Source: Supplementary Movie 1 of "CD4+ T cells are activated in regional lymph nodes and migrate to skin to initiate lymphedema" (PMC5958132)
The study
The authors injure lymphatics in mice, either in the tail or by removing the popliteal lymph node behind the knee (PLND), and ask what CD4+ T cells do in the disease that may follow. They compare wild-type mice, CD4 knockout mice, and CD4 knockout mice given naive CD4+ T cells.

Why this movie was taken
It is the CD4 knockout case without transferred T cells, after PLND; companion movies show the other groups. Indocyanine green (ICG), a near-infrared dye, was injected into the skin of the first webspace of the hindfoot to be taken up by lymphatic vessels. The mouse moved freely for 30 min, then was anaesthetised and its hindlimb imaged, about 4 weeks after surgery. Single greyscale panel; brighter means more ICG signal. The authors measured intensity over time in a region on the dominant collecting lymphatic vessel. No clock or scale bar is visible in the frames shown; the frame interval is not stated.

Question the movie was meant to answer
Does ICG brightness along the collecting lymphatic vessel change over time, and if so, in what pattern and how often?

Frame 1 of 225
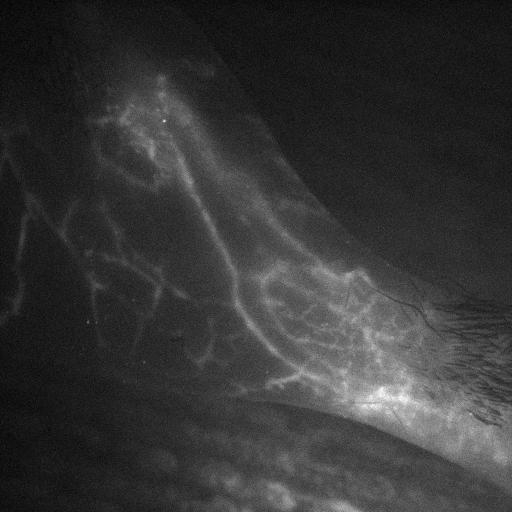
The hindlimb's lymphatic drainage is carrying ICG, which binds protein in the tissue fluid and marks where lymph goes. Normally, blind-ended dermal capillaries take up fluid and pass it through precollectors to collecting vessels. There, lymphatic muscle cells contract segment by segment between one-way valves and drive lymph toward the popliteal node. Here that node was removed about four weeks ago, so lymph must find another way out, and this mouse lacks CD4+ T cells. In other work on lymphedema, these cells promote inflammation and fibrosis that weaken pumping. The movie asks whether the collector still pumps: each contraction should push a packet of dyed lymph along, so brightness at one point should rise and fall.

At this moment the dominant collector is filled, running as a continuous, fairly slender line from the ankle up the leg to a hazy tangle, probably near the surgical site, where vessels may have rerouted or dye may have leaked. Dye is strongest toward the foot, nearest the injection. A honeycomb of fine dermal lymphatics is also filled near the ankle, and thinner branches lie farther from the collector; these may be collateral routes or some dermal backflow. The vessel is evidently open to dye, but a single frame cannot show contraction, its rate or flow direction.

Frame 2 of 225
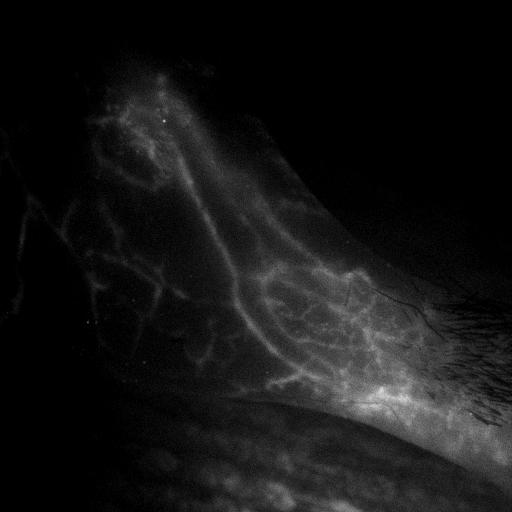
The lymphatics show no clear change in filling over this single step. The collector still holds a continuous column of ICG from the ankle to the tangle, with the same course and about the same calibre, and the dermal honeycomb and thinner branches remain filled. The whole picture is darker, but so is the background beyond the limb where there is no lymph, so this is a shift in exposure or display scaling rather than dye draining away.

A contraction should look different: one segment between valves would narrow and dim relative to its neighbours, and the next segment along would brighten as it received the lymph. Neither is evident here, so the vessel may be between beats, or any change may be too small to separate from the overall dimming. One interval cannot show that pumping is absent, and frame 1 is a poor baseline for judging later rises and falls.

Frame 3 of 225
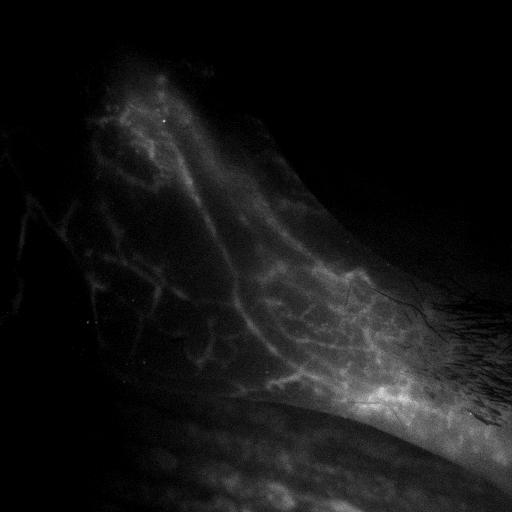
The dominant collector has lost dye along its middle stretch, as expected if lymphatic muscle there has squeezed and driven lymph out. Between the bend at mid-leg and the stretch just below the tangle, the vessel is now thinner and dimmer, while the stretch just below the tangle stays well filled. Below the bend it is also somewhat slimmer. Surrounding skin and the foot keep about the same brightness and the vessel's course is unchanged, so an exposure change or limb movement is unlikely to explain this.

A looping vessel at the proximal edge of the honeycomb also dims, and part of its outline breaks up. Dermal capillaries lack muscle, so this is probably a contractile precollector or a passive loop emptying. A faint branch joining the collector at the bend toward the thinner network is slightly clearer, perhaps taking some lymph, though that is tentative.

Refilling would support a beat; continued dimming would suggest simple drainage. Flow direction remains unresolved.

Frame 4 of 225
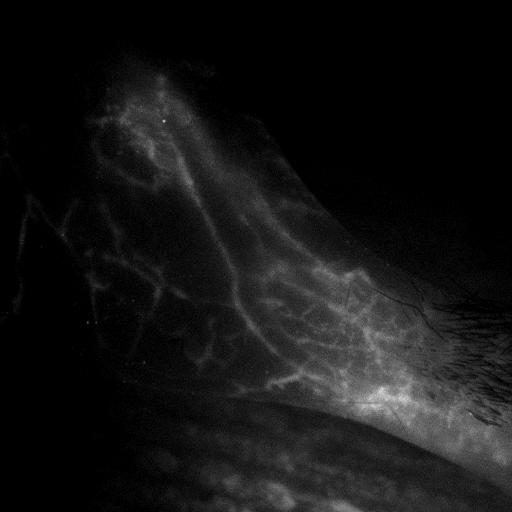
The dominant collector has begun to refill, but only near the bend, so its lymphatic muscle is probably just starting to relax. The middle stretch next to the bend is wider and better filled with ICG than a frame ago. Farther up toward the tangle it is still thin, and the stretch below the bend has not recovered; near the ankle junction it is even a little dimmer. The foot and surrounding skin are unchanged, so exposure does not explain these local differences. Neighbouring lengths of one vessel being in different states fits segments contracting and relaxing at slightly different times.

Lymph entering the segment at the bend could have been squeezed out of the lower stretch, which would mean flow up the leg. It could also have come back from above past leaky valves, since no travelling packet can be followed.

The loop at the proximal edge of the honeycomb has not recovered either and is at its faintest so far. The branch at the bend stays faint, giving no added support for lymph diverting into it. A full recovery would be needed to call this one complete beat.

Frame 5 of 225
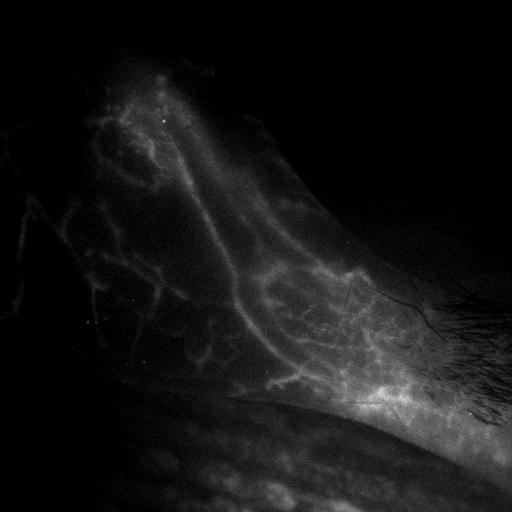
The dominant collector has now refilled, completing one cycle of emptying and filling and favouring contraction and relaxation of lymphatic muscle over one-way drainage. Both the middle stretch and the stretch below the bend are back to about the width and brightness they had at frame 2, while the foot keeps about the same brightness. The emptying took one frame, whereas full recovery took two, as expected if a quick squeeze is followed by slower filling. Inflow from the foot side is the likely source, but no packet of dye can be followed, so backflow remains possible.

The honeycomb changes unevenly. The curved vessel at its proximal edge recovers along with the collector and again forms a clear loop. Meanwhile, a straight oblique vessel inside the loop has nearly lost its ICG signal. Such opposite changes are hard to explain by exposure alone, so lymph may be shifting between connected channels, although slight changes in focus could alter such fine vessels. Without a second contraction, there is still no rate to report.

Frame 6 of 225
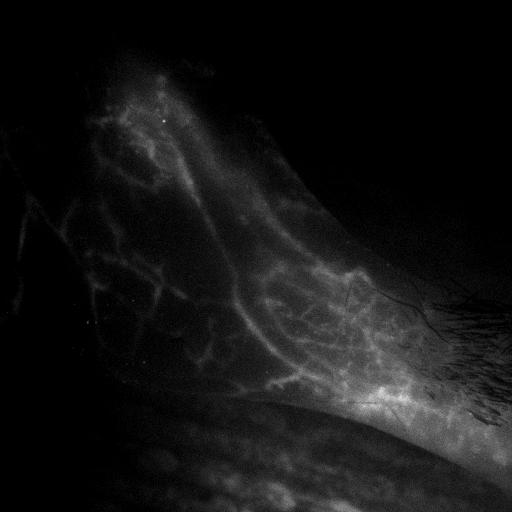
The dominant collector has emptied along its middle stretch a second time, so its lymphatic muscle is probably contracting repeatedly. From the bend toward the tangle, the vessel has become a thin, faint line, while the stretch just below the tangle is broad and bright and the stretch below the bend remains full. Adjoining parts of one vessel in different states point to local squeezing, not lost dye supply or dimming. The sharp change near the bend may mark a valve or the edge of a contracting segment. The full proximal stretch fits lymph being pushed up the leg, but no travelling packet is visible.

The troughs at frames 3 and 6 are three frames apart. One interval cannot establish regularity, and without the frame interval it gives no rate.

In the honeycomb, the curved proximal vessel dims again while the oblique channel inside it returns. This may be lymph shifting with the beat, though skin movement or focus could contribute.

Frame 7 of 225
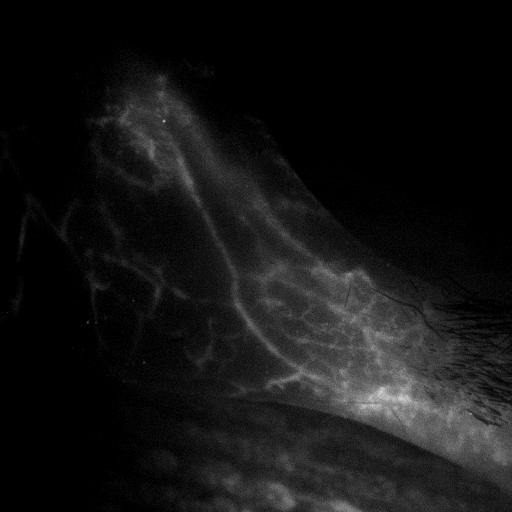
The dominant collector is partway through its second refilling, as expected if its lymphatic muscle contracts quickly and relaxes more slowly. The middle stretch, a faint thread one frame ago, is a continuous column of ICG again, but it has regained only part of the width and brightness it had at frame 5. As after the first emptying, the part next to the bend recovers furthest, while the part nearer the tangle lags. The stretch below the bend is very slightly less bright near the ankle and the foot is little changed. Lymph may therefore be passing from the lower stretch into the relaxing middle segment, which would fit flow up the leg. Some backflow from the still-filled stretch below the tangle cannot be excluded.

In the honeycomb, the curved vessel along the collector side stays dim and its lower part fades further, while the oblique channel is clearer. Because this part of the curved vessel did not recover with the collector, frame 6's suggestion that these shifts follow the beat is weakened; the vessel could have a timing of its own. Two emptyings support repeated pumping, but regularity remains untested.

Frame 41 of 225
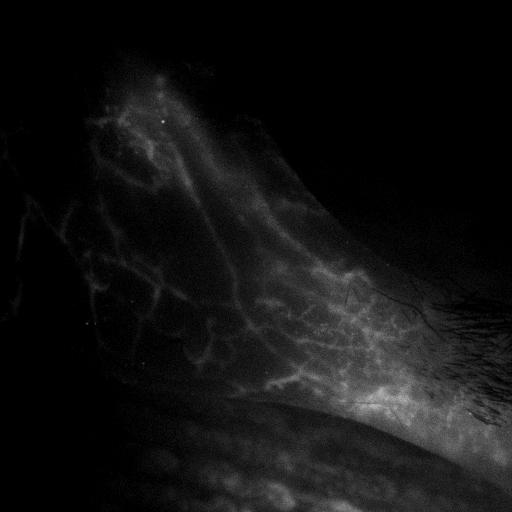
The collector is still pumping more than thirty frames on, and its lower stretch now takes part in the beat. The middle stretch has emptied roughly every three to five frames throughout. Until about frame 25 the lower stretch lost no more than about a quarter of its signal during these beats; from about frame 27 it loses half or more in most of them. The contracting zone has therefore probably lengthened toward the foot. The side branch at the ankle junction and the foot keep their dye, so supply has not run out. Beats faster than the sampling could still be missed.

In the latest cycle both stretches filled, then dimmed together; the middle was already near its minimum one frame before the lower stretch reached its own. Emptying therefore need not start at the foot end. In isolated rat collectors, contraction waves often start at the outflow end (PMC12148206), and one-way valves can still send lymph forward.

At its fullest, the lower collector is about a third less bright than at frame 7, probably because it carries less dye. The honeycomb's proximal loop and oblique channel are fainter, but the collateral network persists, with no obvious spread of dermal backflow.

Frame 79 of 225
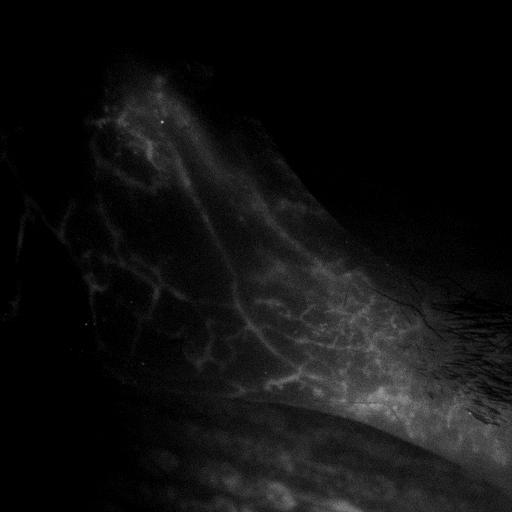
The collector is still contracting and refilling after many more beats, so its lymphatic muscle has kept pumping without evident failure. In the latest cycle, the middle stretch is already thin while the lower one still holds dye. Both then fade to near-invisible threads together, while the segment just below the tangle stays bright. Both largely refill over the next two frames. The middle stretch empties every three to six frames across this interval, most often every three or four, so the beat is repeated but not strictly regular. No rate follows without the frame interval.

The two stretches reach their minimum together here, although one led the other at frame 41. The phase between segments may vary slightly, or sampling may be too coarse to resolve a quick wave, so the direction of spread remains open.

The dye load is falling. Foot-side skin and a patch of honeycomb are up to about a fifth dimmer than at frame 41, and the collector at its fullest and the segment below the tangle are dimmer by a similar amount. The same contraction is therefore probably moving less dye, as ICG clears from the dermis, though bleaching could contribute. The collateral network persists, without new dermal backflow.

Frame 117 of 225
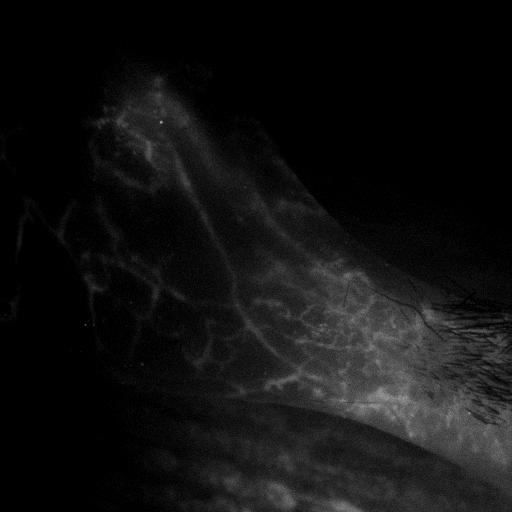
The collector is still pumping nearly forty frames later, with no sign that its lymphatic muscle is tiring: both stretches still empty almost completely and refill nearly as well as at frame 79. In the latest cycle both were near-invisible threads together. The part of the middle stretch next to the bend then partly refilled while the lower one stayed empty, and both were full one to two frames later. Beats come three to six frames apart, averaging about four.

The segment below the tangle stays bright and ends abruptly, always at the same place, where the empty vessel begins. A closed valve is probably holding lymph there, making large backflow less likely.

The curved channel running beside the collector also fills and empties, but about every three frames and out of step with it. Fine channels in the distal honeycomb follow a similar three-frame rhythm. Dermal capillaries lack muscle, so a second contractile vessel, with its own pacemaker, probably drives these pulses.

Foot-side dye stops falling and begins to rise: from about frame 95 a patch at the hairline brightens, by about half overall, and the distal honeycomb gains about a fifth. Fresh dye is probably arriving from the foot. The collateral network persists, without obvious new dermal backflow.

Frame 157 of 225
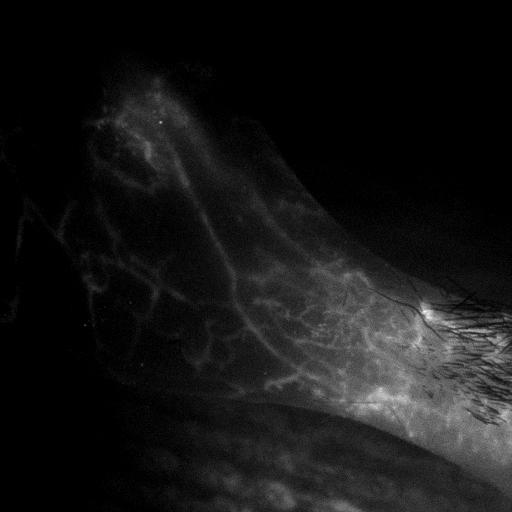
The collector keeps beating with no sign of fatigue, and its stroke still looks nearly complete. In the latest cycle both stretches emptied within one frame and refilled over about two, reaching at least the width they had at frame 117. This fits a quick squeeze by lymphatic muscle followed by slower filling. That cycle lasts about three frames, and beats over the whole interval come three to five frames apart, averaging about four. The lower stretch now refills at least as early as the middle one, unlike at frame 117. That suits supply from the foot side, but the segments' timing clearly varies.

The foot-side skin has gained much more ICG: the patch at the hairline has about doubled since frame 117, and the channels around the distal honeycomb are also brighter, so fresh dye is arriving from the injected foot. The patch rises in pulses about four to seven frames apart while the skin stays still, so it is probably filling and emptying rather than moving. The segment just below the tangle is also about half again as bright and now brightens further when the middle stretch empties, as expected if each stroke delivers dye up the leg. The collateral network has not visibly expanded.

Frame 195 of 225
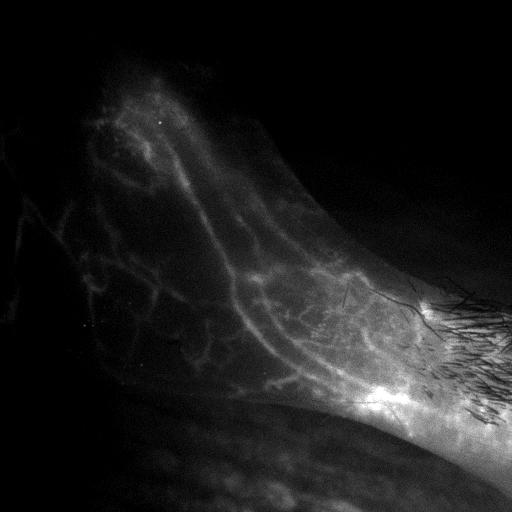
More dyed lymph is arriving from the foot, yet the dominant collector is now beating less often. Its beats came about every four frames up to frame 158 but later come four to eight apart. Each still drains the middle stretch to about a third of its filled signal or less, so the stroke has not weakened. After emptying around frames 189 to 190, both stretches refill within a few frames and stay full through frame 195. This is a filling pause: the lower stretch is now about twice as bright as at frame 157. More filling pressure would be expected to speed mouse popliteal vessels (PMC12632312), but forward flow slows and weakens contractions in isolated rat collectors (PMC12148206). Stronger inflow could therefore be slowing this vessel; anaesthesia is another possibility.

The neighbouring channel keeps its own faster rhythm, filling and emptying every three to five frames. In the latest cycle its lower part brightens and empties, the branch point near the bend lights up, and a thin extension farther up the leg becomes clearer. This looks like a packet moving proximally, so the channel is probably a contractile collateral collector. The ankle patch is much brighter while vessels in the distant network have not gained contrast, which strengthens the case for fresh inflow from the foot.

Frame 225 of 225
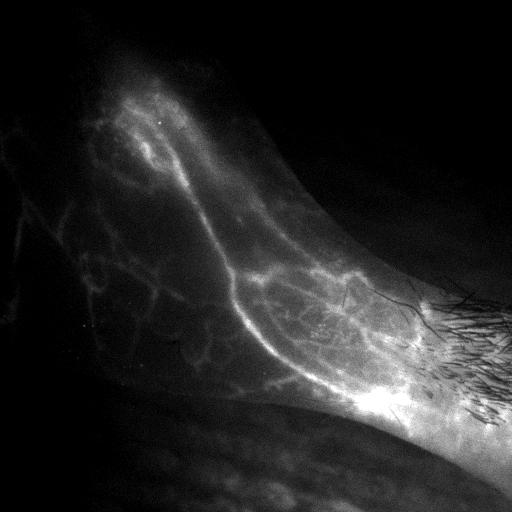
The dominant collector is carrying far more ICG and pumping in fewer, larger strokes. Since frame 195 it has emptied near frames 198, 203 and 218. From frame 204 to 217 its lower stretch filled about threefold without emptying, so this was a true pause, with no sign of missed beats. The middle stretch fell to about a third of its filled signal each time, as it did earlier. Around frame 203 a bolus can be followed: the lower stretch swelled with dye as the middle emptied, then emptied as the middle refilled, and the segment below the tangle brightened most one frame later. That fits lymph moving up the leg, although some back-leak from the contracting middle could have helped fill the lower stretch first.

The final contraction is shallower, at least so far: the middle stretch slims to about 60 percent of its filled signal while vessels in the tangle brighten by about a quarter. Meanwhile, the neighbouring channel keeps filling and emptying about every four frames, passing dye to the branch point near the bend. The ankle patch is broader and brighter, while vessels in the distant network gain no contrast.

Pumping therefore persists here without CD4+ T cells, increasingly as widely spaced strokes, but this movie alone cannot show that their absence preserves it.

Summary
Collecting lymphatics take dyed lymph from the skin of the foot and drive it up the leg by muscle contraction between one-way valves. At frame 1 the dominant collector was already filled up to a tangle, probably near the excised node; the darkening at frame 2 was an exposure or display shift. The middle stretch emptied at frame 3, was full again by frame 5, and emptied again at frame 6. It went on to empty about 50 times in the movie. The stretch below the bend joined strongly from about frame 27, usually emptying with the middle or one frame later.

Dye in the foot-side skin and collector declined until about frames 80–90. Skin at the hairline then brightened from about frame 95 and the ankle and foot followed, which fits fresh dye arriving from the injected foot. From about frame 160 the dominant collector beat less often while filling with more dye. By the end it was emptying in large, widely spaced strokes, and the tangle brightened as it ejected. A neighbouring channel kept a separate, faster rhythm and passed dye up to a branch point near the bend.

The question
Yes. Brightness along the dominant collector rises and falls repeatedly, usually with a quick fall and a refilling over two or more frames. The middle stretch typically drops to between a fifth and two fifths of its filled signal. Beats are three to six frames apart, occasionally seven, and average about four frames up to about frame 160. Intervals then lengthen to four to nine frames, with one of fifteen near the end. The swings do not become shallower: the fraction emptied is similar in most late beats, and the amount of dye moved is larger. Only the last beat, still under way at frame 225, is partial.

The frame interval is not stated. The same group's earlier protocol took one image every eight seconds for 30 minutes (PMC4726274), which would give 225 frames, as here. If that applies, the middle stretch beat about 1.7 times per minute overall, with cycles of roughly 30 seconds lengthening later. Such sampling could alias faster beats, though the smooth filling during late pauses argues against it there.

Companion movies put this in context. The main vessels sampled in the wild-type and T-cell-transfer movies stay filled and vary by only a few percent, whereas a collector in the iNOS knockout movie pulses clearly. These are single examples, so they agree with CD4+ T cells impairing pumping but do not prove it.

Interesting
First, neighbouring vessels keep different rhythms. Around frames 60–120 the channel beside the collector and the distal honeycomb pulse about every three frames while the collector averages four; late on, the channel beats about every four frames while the collector pauses for up to fifteen. The hairline patch pulses at four to seven frames, then more slowly. The skin barely moves, so motion is an unlikely cause. Separate pacemakers are probable for the two vessels. Faster imaging with traces from both would test this.

Second, the collector slows as its dye load rises. Higher filling pressure normally speeds mouse popliteal vessels (PMC12632312), whereas imposed flow inhibits contraction in isolated rat collectors (PMC12148206). Stronger inflow could explain the slowing, but deepening anaesthesia or fading stimulation from positioning could too. Confidence is high for the slowing, low for its cause. Recording pressure and anaesthetic depth while varying inflow would separate these.

Third, emptying often reaches its minimum in the middle stretch no later than in the stretch nearer the foot, yet lymph still seems to move proximally: late strokes brighten the segment above and the tangle, and a bolus can be followed near frame 203. Valves, rather than the order of contraction, may set the direction. Imaging at several frames per second, with valve position marked, would show whether the contraction wave runs backward while flow goes forward.

